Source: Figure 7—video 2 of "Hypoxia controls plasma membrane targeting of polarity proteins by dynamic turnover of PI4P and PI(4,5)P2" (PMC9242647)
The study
The authors use live imaging of genetically encoded sensors in Drosophila follicle cells and cultured human cells to study how low oxygen or ATP inhibition affects the phosphoinositides PI4P and PI(4,5)P2 at the plasma membrane, and proteins that bind there by charge.

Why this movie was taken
It follows PI4P and ATP together in living HEK293 cells, starved of glucose for 6 h and imaged by confocal microscopy at 37 °C. ATP production is blocked with 2-deoxyglucose (10 mM) and antimycin (2 µM), then the drugs are washed out; the times of addition and washout are not marked in the frames seen. Two rows, apparently two example cells. Left, green: P4M×2::GFP, which binds PI4P at the plasma membrane and on intracellular compartments (intracellular puncta are overexposed). Middle, magenta: MaLionR, an intensity-based ATP sensor, brighter with more ATP. Right, grey: unlabelled, probably the CellMask plasma membrane dye. Printed clock 0 to 109 min; no scale bar.

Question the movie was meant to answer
How do the location of the PI4P sensor and the brightness of the ATP sensor change over time during ATP inhibition and after washout, and how do their timings compare in each cell?

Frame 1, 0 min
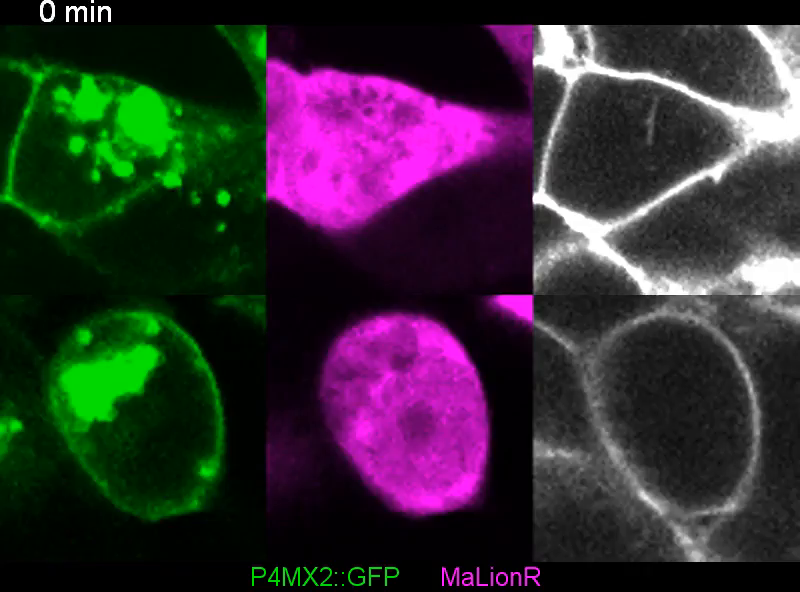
These HEK293 cells keep PI4P at the plasma membrane through continuous turnover. From other work, a PI 4-kinase, mainly PI4KA, spends ATP to make PI4P there, PIP 5-kinases spend more to convert some into PI(4,5)P2, and phosphatases and lipid transfer to the ER drain the pool. PI4P helps give the inner leaflet the negative charge that holds polybasic proteins. Six hours without glucose should leave the cells leaning on mitochondria; antimycin blocks respiration at complex III and 2-deoxyglucose blocks residual glycolysis, so the experiment asks whether surface PI4P falls with ATP and returns after washout.

Both cells now look energised and PI4P-replete, probably before the drugs act. P4M×2::GFP lines the surface of each, following the contour marked by the presumed membrane dye, and is weaker in the cytosol. Much of each dark interior is probably nucleus, which this sensor hardly enters, so darkness there does not measure free cytosolic sensor. The line is strongest along the upper cell's left border, where an adjoining cell's membrane may contribute. The sensor also loads large internal compartments, probably Golgi and endosomes, too overexposed to judge. MaLionR is bright throughout both cells, with organelles excluding it. The upper cell is brighter, and partly saturated, but expression also sets this intensity, so ATP can be compared only within each cell over time.

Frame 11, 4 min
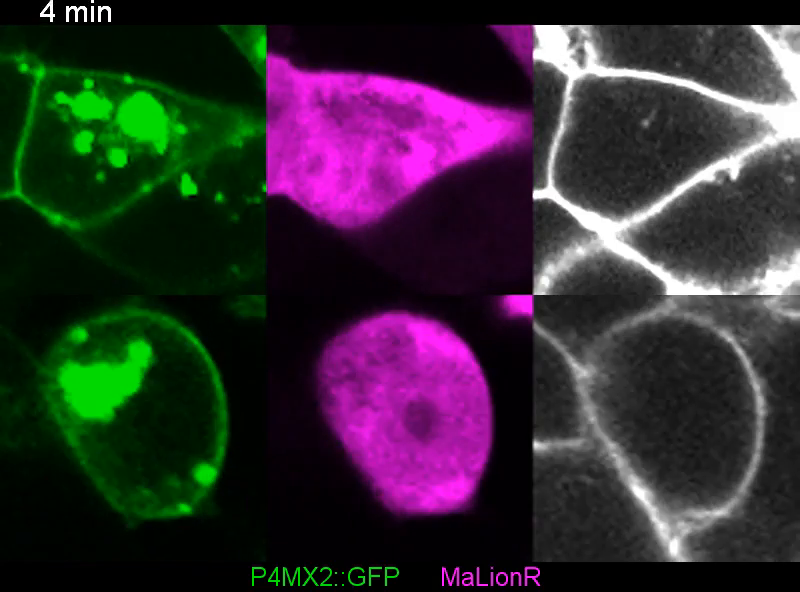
Both cells still hold surface PI4P, while ATP may just be starting to fall. MaLionR rises slightly to 2 min, then dims by about a tenth in both cells by 4 min, and part of the upper cell's signal was saturated, so its real loss could be larger. A change this small could still be focus and needs later points, but it runs the same way in both cells. P4M×2::GFP still lines each plasma membrane with no clear rise in the cytosol, so synthesis is still roughly keeping pace with PI4P loss. The sensor line along the upper cell's lower border looks more continuous, but that cell has also shifted and focus may have changed, so this is not good evidence for extra PI4P.

The cells remain mechanically active: PI4P-positive compartments shift and regroup, probably through transport and endosomal traffic, and a small membrane projection at the upper cell's lower border changes shape. The thin dye-labelled strand within the upper cell's outline shortens progressively; it could be a membrane fold, tubule or protrusion leaving the optical section. Such movement is ordinary and is not evidence of energy stress.

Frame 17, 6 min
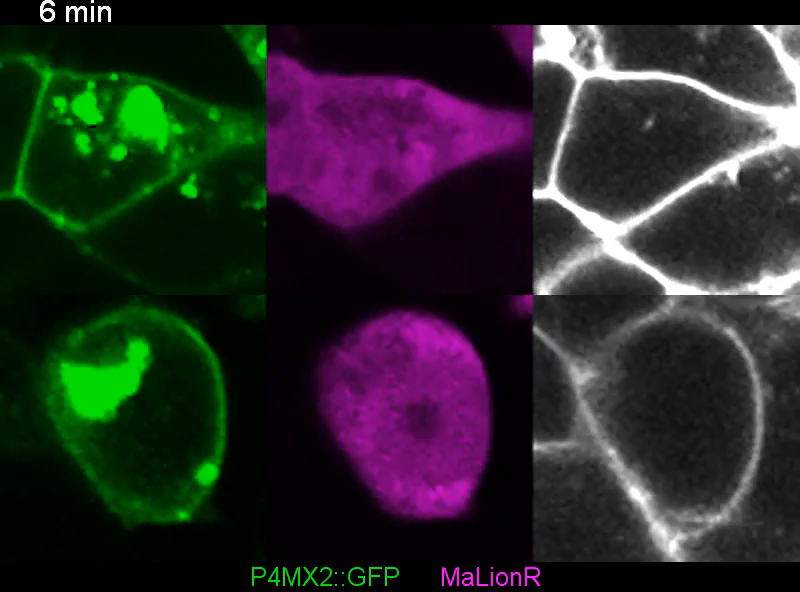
ATP is now falling fast in both cells, while surface PI4P is still largely in place. The slight dimming of MaLionR at 4 min continues at 5 min and becomes steep by 6 min, taking the upper cell to about half its brightness and the lower cell to about two thirds, and the sensor-expressing neighbours dim too. The fall extends throughout each cell, as expected if a freely diffusing ATP pool is draining. The inhibitors have probably taken effect: antimycin stops mitochondrial supply, and hexokinase spends ATP phosphorylating 2-deoxyglucose, which could make the early loss abrupt. A pH change could in principle dim the sensor, but MaLions are reported to have low pH sensitivity (PMC9221525), and the other two signals show no matching collapse.

P4M×2::GFP still outlines both plasma membranes, with no clear rise in the cytosol; the upper cell's left line is slightly weaker. Surface PI4P therefore has not matched the first ATP drop. The remaining ATP may still support PI 4-kinase, or the existing lipid may take longer to be dephosphorylated or removed. Both cells keep their shape and dye-marked membrane, so they have not simply lost their surface.

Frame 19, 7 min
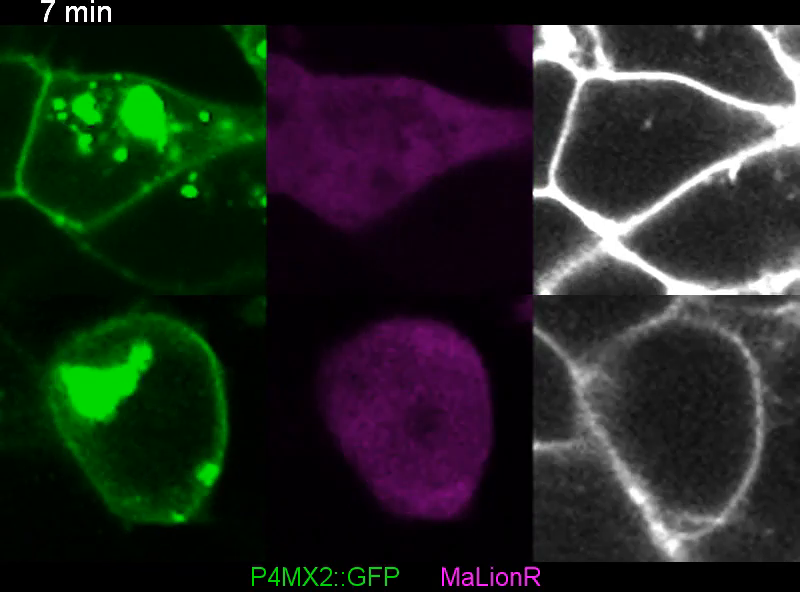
Both cells are now losing ATP steeply. A further drop confirms the fall seen at 6 min: MaLionR loses roughly half its remaining brightness within a minute in each cell, throughout the interior, and sensor-expressing neighbours dim too. Such speed fits ongoing consumption by ion pumps, biosynthesis and 2-deoxyglucose phosphorylation once resupply is blocked, with adenylate kinase and any phosphocreatine no longer buffering the loss. The sensor probably saturates at high ATP and fades out at low ATP, so ATP may have begun falling before MaLionR dimmed, and brightness is not proportional to concentration.

Most surface PI4P still persists, but it is beginning to slip. P4M×2::GFP outlines both plasma membranes; the line has changed little in the lower cell, while the upper cell's left border has weakened noticeably although membrane dye there has not. No convincing rise appears in the cytosol yet. PI4P therefore lags the ATP drop by only a minute or two in the upper cell and by longer in the lower. PI 4-kinase is probably slowing already, but existing PI4P must still be dephosphorylated, converted or transferred away before bound sensor is released.

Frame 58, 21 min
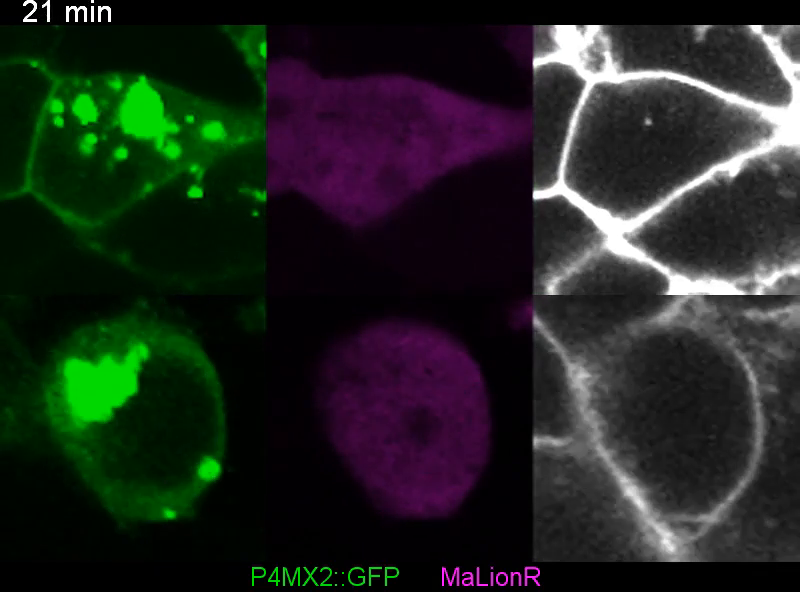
Surface PI4P has now run down in both cells, lagging ATP by minutes. MaLionR reaches its low by about 9 min in both cells and then creeps up slightly, more in the lower cell, so ATP has probably reached a level the sensor barely resolves; the plateau does not prove that ATP is absent. P4M×2::GFP leaves the plasma membrane more gradually. About half of the eventual loss is reached by about 7 min along the upper cell's left border and 11 min along the lower cell's right border, against about 6 min for MaLionR, and both borders bottom out near 20 min at roughly half their starting brightness. In the lower cell, sensor builds up in the cytosol around the darker nucleus, clearly by 14 min, as the surface line fades. The upper cell loses its line to a similar degree but shows little cytosolic gain; its nucleus fills much of this section.

The dye still marks both surfaces. The lower cell's top edge blurs, but its right border stays distinct while losing sensor, so focus alone is unlikely to explain the release. Probably PI 4-kinase can no longer replace PI4P lost to phosphatases, lipid transfer and conversion. Internal compartments stay overexposed; those in the upper cell cover about a third less area than at the start, a drop that came mostly before 9 min and may reflect focus or partial loss.

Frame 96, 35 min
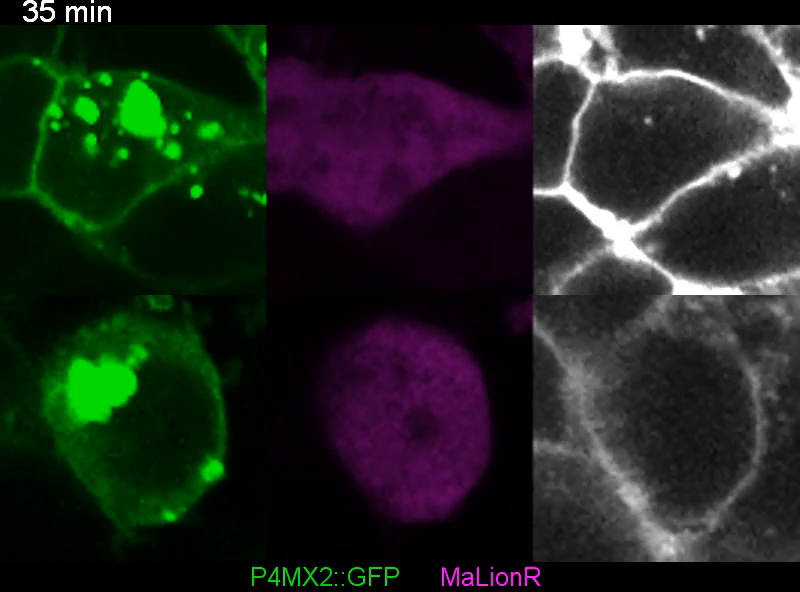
Both cells remain short of ATP, but surface PI4P is no longer falling and has partly returned in both. In the upper cell, P4M×2::GFP traces the left border more distinctly from about 26 min and regains about a third of what was lost there, with only a slight change along the lower border. In the lower cell, the right border strengthens by a similar fraction between about 24 and 35 min, although much sensor remains in the cytosol. Dye along both brightening borders dims over the same period, which argues against simply more membrane in focus, although the borders bend and a neighbour may contribute in the upper cell.

MaLionR stays far below its starting brightness but has crept upward since 9 min, by about a third in the lower cell and under a tenth in the upper. Possibly a little ATP synthesis has resumed, or slower PI4P removal lets residual kinase activity catch up. A slow drift in the sensor is also possible, and without a marked washout or a large ATP rise this is not yet evidence of recovery from the drugs. Internal compartments remain loaded.

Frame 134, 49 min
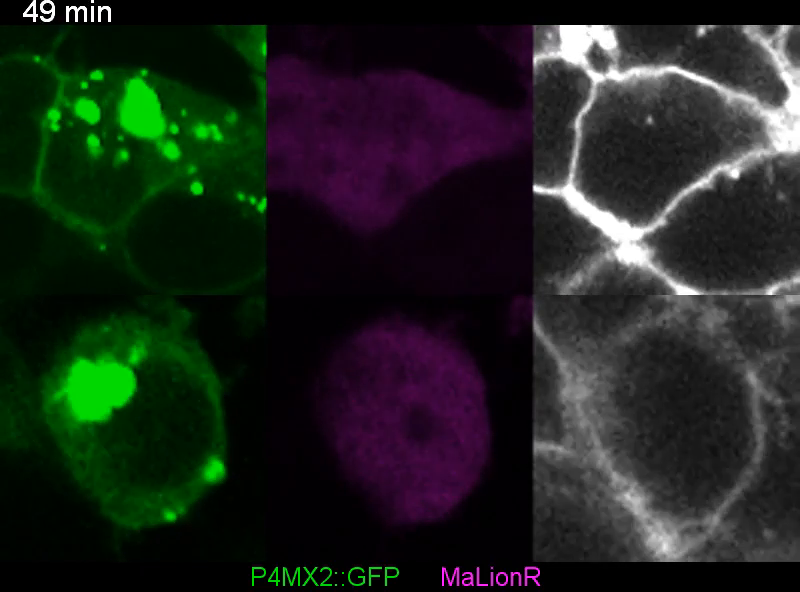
Both cells remain short of ATP, and their partial hold on surface PI4P is now slipping. MaLionR creeps up until 47 min, by about half from its low in the lower cell and a sixth in the upper, and then drops by nearly a third in both cells between 47 and 49 min. A step shared by separate cells within two minutes points to something done to the whole dish. A companion recording of the same treatment, with a PI(4,5)P2 sensor, shows the same step at 47 min in both of its cells, so a change of medium, probably the start of washout, is the likeliest cause. It could mean that remaining ATP has dropped again, or that the new medium changes the sensor signal; the dye signal does not fall with it, so loss of focus is unlikely. Nothing yet looks like recovery.

In the upper cell, P4M×2::GFP fades slowly from its peak near 35 min and further by 49 min while the membrane dye there stays strong. The lower cell's right border weakens in parallel, and its cytosol keeps sensor around the dark nucleus. The gain noted at 35 min therefore did not last. Residual PI 4-kinase activity probably balanced PI4P removal for a while, and may now be losing. Internal compartments in both cells still hold sensor.

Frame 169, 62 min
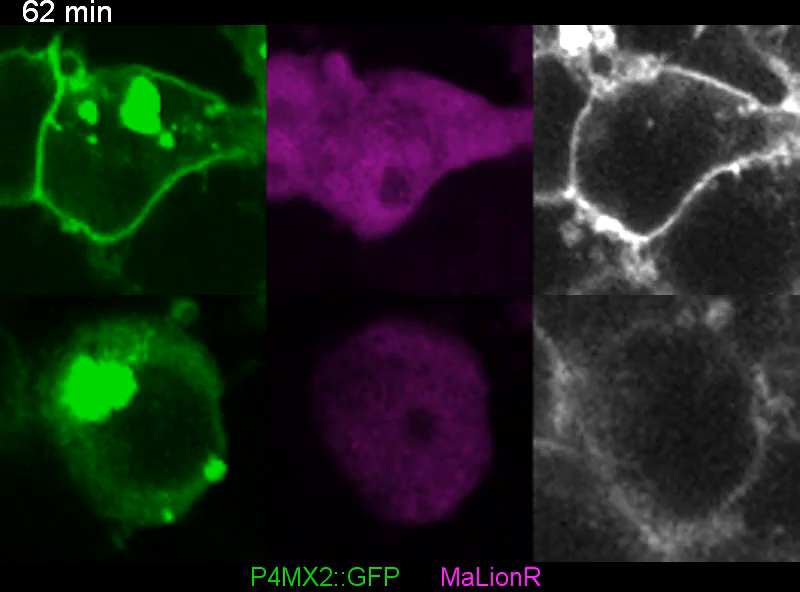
The upper cell is now rebuilding surface PI4P, and its ATP recovers visibly just afterwards, probably because the inhibitors are being washed out. P4M×2::GFP weakens a little further to about 54 min, then sharpens along the border from 55 to 56 min, while MaLionR is still dim. By 62 min the sensor forms a strong, continuous line, including the upper right edge. MaLionR begins to lift at about 57 min and has doubled by 62 min. The membrane dye does not brighten in parallel, so more membrane in focus cannot easily explain the return.

PI 4-kinase probably resumes work at ATP levels too low for MaLionR to resolve, so PI4P need not truly precede ATP. At 60 to 61 min a small rounded protrusion appears on the cell's upper edge beside the left neighbour, outlined by P4M×2::GFP and filled with MaLionR, which resembles a bleb. Either cell could be its source; pressure on a poorly attached membrane would produce it as contractility resumes, but neither is imaged.

The lower cell has not recovered: MaLionR stays low, at the level it reached after the 47 to 49 min step, and sensor remains in the cytosol with a faint right border. Its mitochondria may restart more slowly.

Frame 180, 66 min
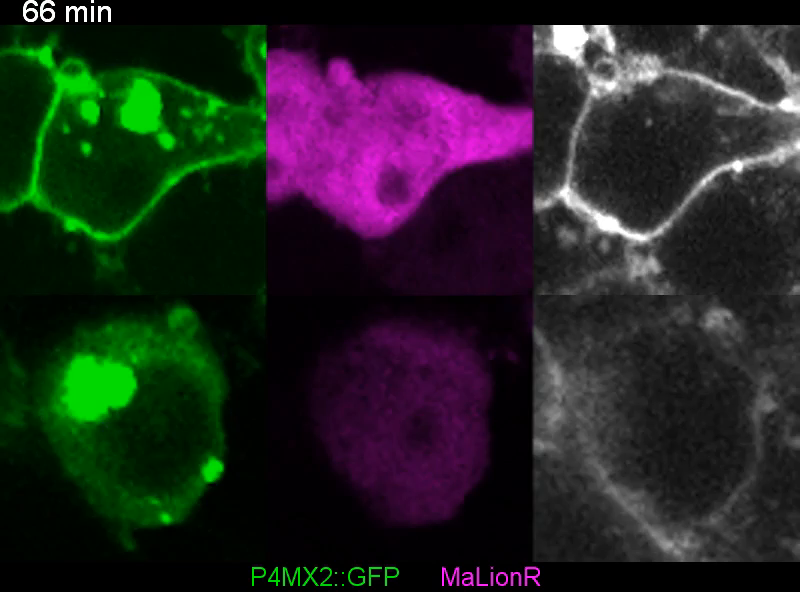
The upper cell is now restoring ATP quickly, with surface PI4P already rebuilt. MaLionR brightens steadily from 63 to 66 min throughout this cell, and a weakly expressing neighbour below it also becomes faintly visible. This sustained rise supports real energy recovery, probably after washout. Resumed respiration, or glycolysis if glucose was returned, could supply the ATP; the frames cannot separate them.

P4M×2::GFP keeps its continuous surface line, now at least as bright as at the start, and gains only modestly while MaLionR climbs by two thirds. PI4P recovery was therefore largely complete before most of the visible ATP rise. Probably PI 4-kinase needs only modest ATP, and synthesis now meets or briefly exceeds removal. The PI4P-lined bleb on the upper edge persists until 65 min and is being drawn in at 66 min, a lifetime of about five minutes, as expected if cortex reassembles under it and contracts.

The lower cell still lags: MaLionR stays low, and sensor remains in the cytosol with no continuous surface line, even where the dye shows the right border. Its surface PI4P therefore remains depleted, consistent with its ATP shortage.

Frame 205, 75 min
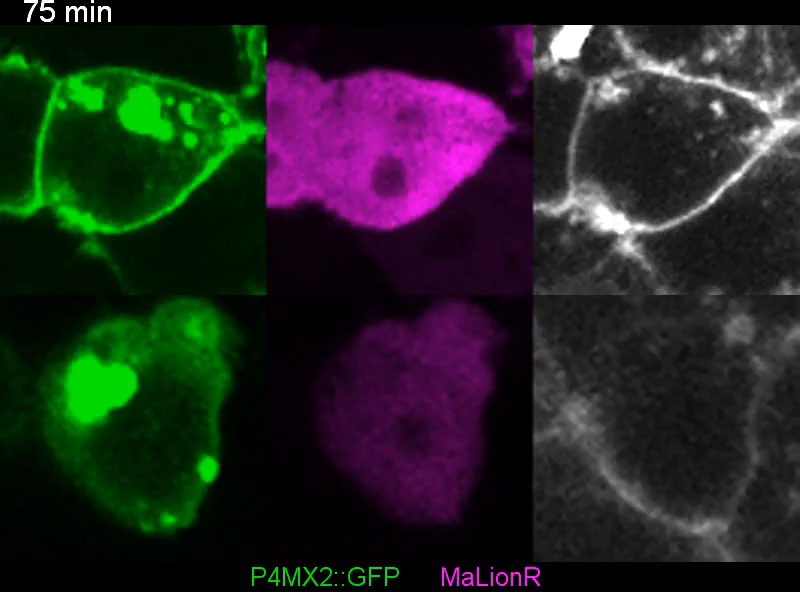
The upper cell is now energised enough to remodel its shape, while its surface PI4P stays high. MaLionR peaks at about 68 min, at no more than three quarters of its starting level, and then levels off or eases slightly; the right end goes on brightening, probably because the cell thickens there. From about 70 min, the cell pulls in its right-hand extension and becomes more compact, and dye-rich folds gather at that end and along the lower left border. Restored ATP probably lets actomyosin contract, although weakened adhesion could also release the extension. P4M×2::GFP remains a continuous line, so PI4P synthesis keeps pace with removal even as the surface is reshaped. Its overexposed internal compartments also cover about twice the area they did at 60 min, which could mean returning internal PI4P or simply a thicker cell.

The lower cell still lacks ATP, but surface PI4P may be starting to return. Between 70 and 72 min it pushes out a rounded bulge at its upper right that fills with both sensors and persists. This resembles a bleb, perhaps formed where depleted phosphoinositides weaken attachment of membrane to cortex, though neither attachment nor PI(4,5)P2 is imaged here. The sensor along its right border brightens gradually from about 67 min without matching dye, while MaLionR rises by only about a tenth.

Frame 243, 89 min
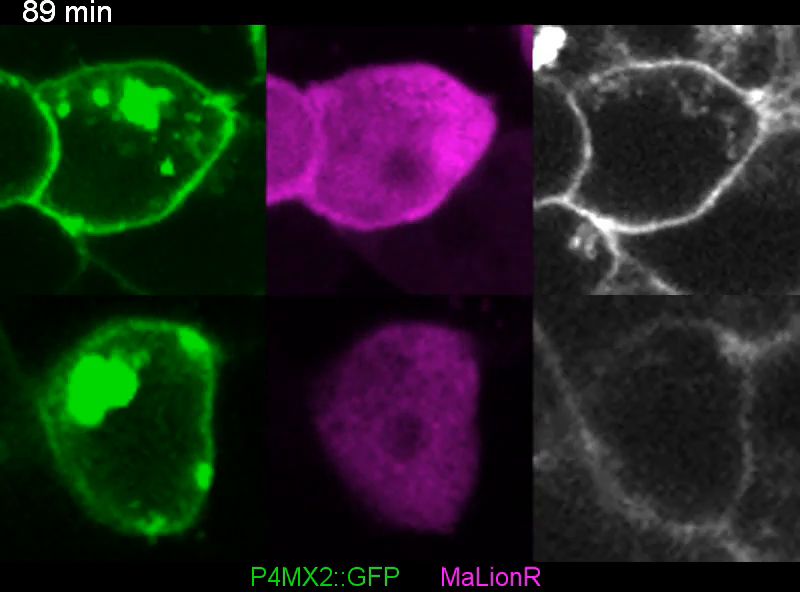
The lower cell is now clearly rebuilding surface PI4P, about 20 minutes after the upper one. Its bulge is drawn back into a smooth outline between 77 and 79 min, as expected if cortex reassembles beneath a bleb and contracts. P4M×2::GFP strengthens from about 75 min along the right border and the lower left flank, and by about 86 to 89 min the right border is as bright as at the start, although some sensor remains in the cytosol. Dye along the right border does not brighten in parallel, so PI4P is probably being resynthesised there. MaLionR also rises, mostly between 74 and 83 min, but reaches less than half its starting brightness, so surface PI4P again returns while visible ATP is still low.

The upper cell keeps its ATP and PI4P. Its MaLionR becomes less even because the nucleus emerges as a paler round area with nucleolus-like dark spots, framed by brighter cytoplasm at the right end. The difference may reflect sensor distribution rather than local ATP. The neighbour progressively bows into the cell across their shared border, suggesting a shifting balance of pressure or cortical tension, while dye-rich folds at the lower left clear into a smoother edge.

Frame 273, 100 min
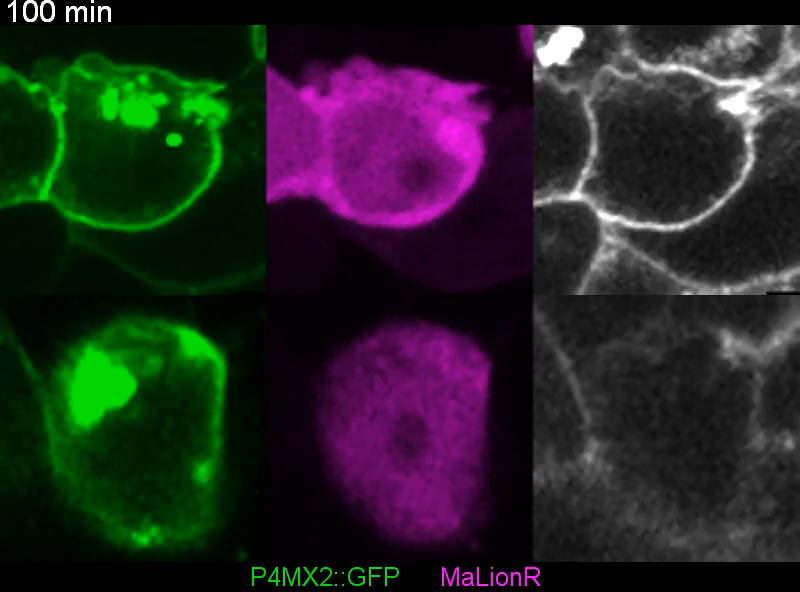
The upper cell, with ATP and PI4P restored, now remodels its surface vigorously. Its lower right side rounds outward, the border with its left neighbour straightens as that neighbour's bulge relaxes, and between 95 and 100 min its upper edge breaks into small folds and rounded protrusions, the largest of which swells at the right shoulder at 99 min and is gone by 100 min. MaLionR fills these and P4M×2::GFP outlines at least the largest, so they carry cytoplasm and PI4P-containing membrane. The turnover recalls the single bleb seen during its recovery at 61 to 66 min, so renewed contractility driving blebs is plausible, though ruffling or stress after re-energising could also contribute. Sensor-loaded compartments gather beneath this edge.

The lower cell consolidates surface PI4P along its right border, where the sensor line becomes more continuous by 94 to 98 min and persists without matching dye brightening. Cytosolic sensor remains and the lower left flank is blurred, so recovery is incomplete. MaLionR creeps up by about a fifth but is still only about half its starting brightness, again suggesting that partial ATP recovery is enough to support PI4P synthesis.

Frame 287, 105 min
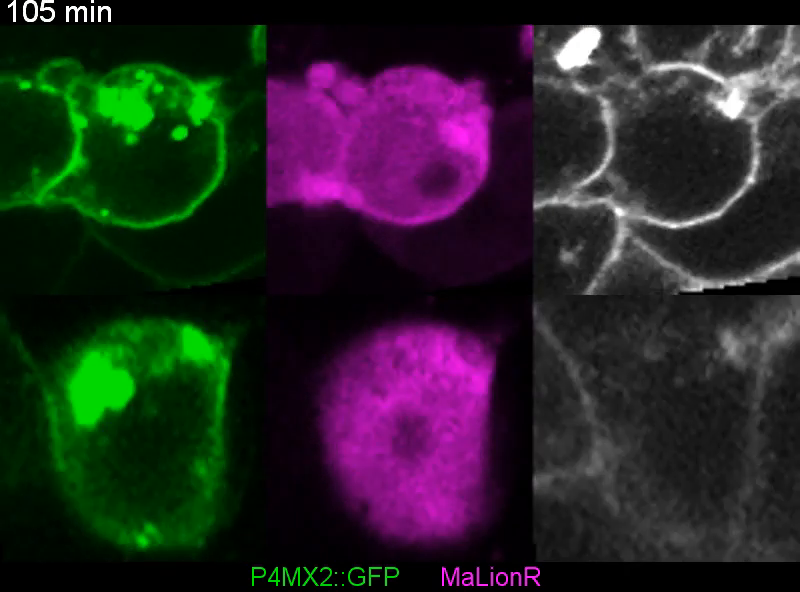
The lower cell now restores ATP in earnest. Its MaLionR barely differs at 101 min, then climbs steadily from about 102 to 105 min throughout the cell, while the upper cell's signal stays roughly level, so a shared imaging change is unlikely. Mitochondrial or glycolytic supply is probably now outpacing consumption, although pH recovery could contribute. P4M×2::GFP had already re-formed a line along the right border before this rise and does not strengthen with it; the left flank is a little clearer, but some sensor remains in the cytosol. Both cells therefore repeat the same order, with surface PI4P rebuilding before most of the visible ATP recovery.

The upper cell keeps its PI4P-lined surface while protrusions on its upper edge turn over within minutes: one fills with MaLionR at the right shoulder at 103 min and is gone by 104 min, and rounded ones persist or re-form near the left neighbour. This rapid turnover favours blebbing, probably driven by actomyosin pressure. The neighbour bows into the cell again, suggesting that the balance of tension across their contact is still shifting.

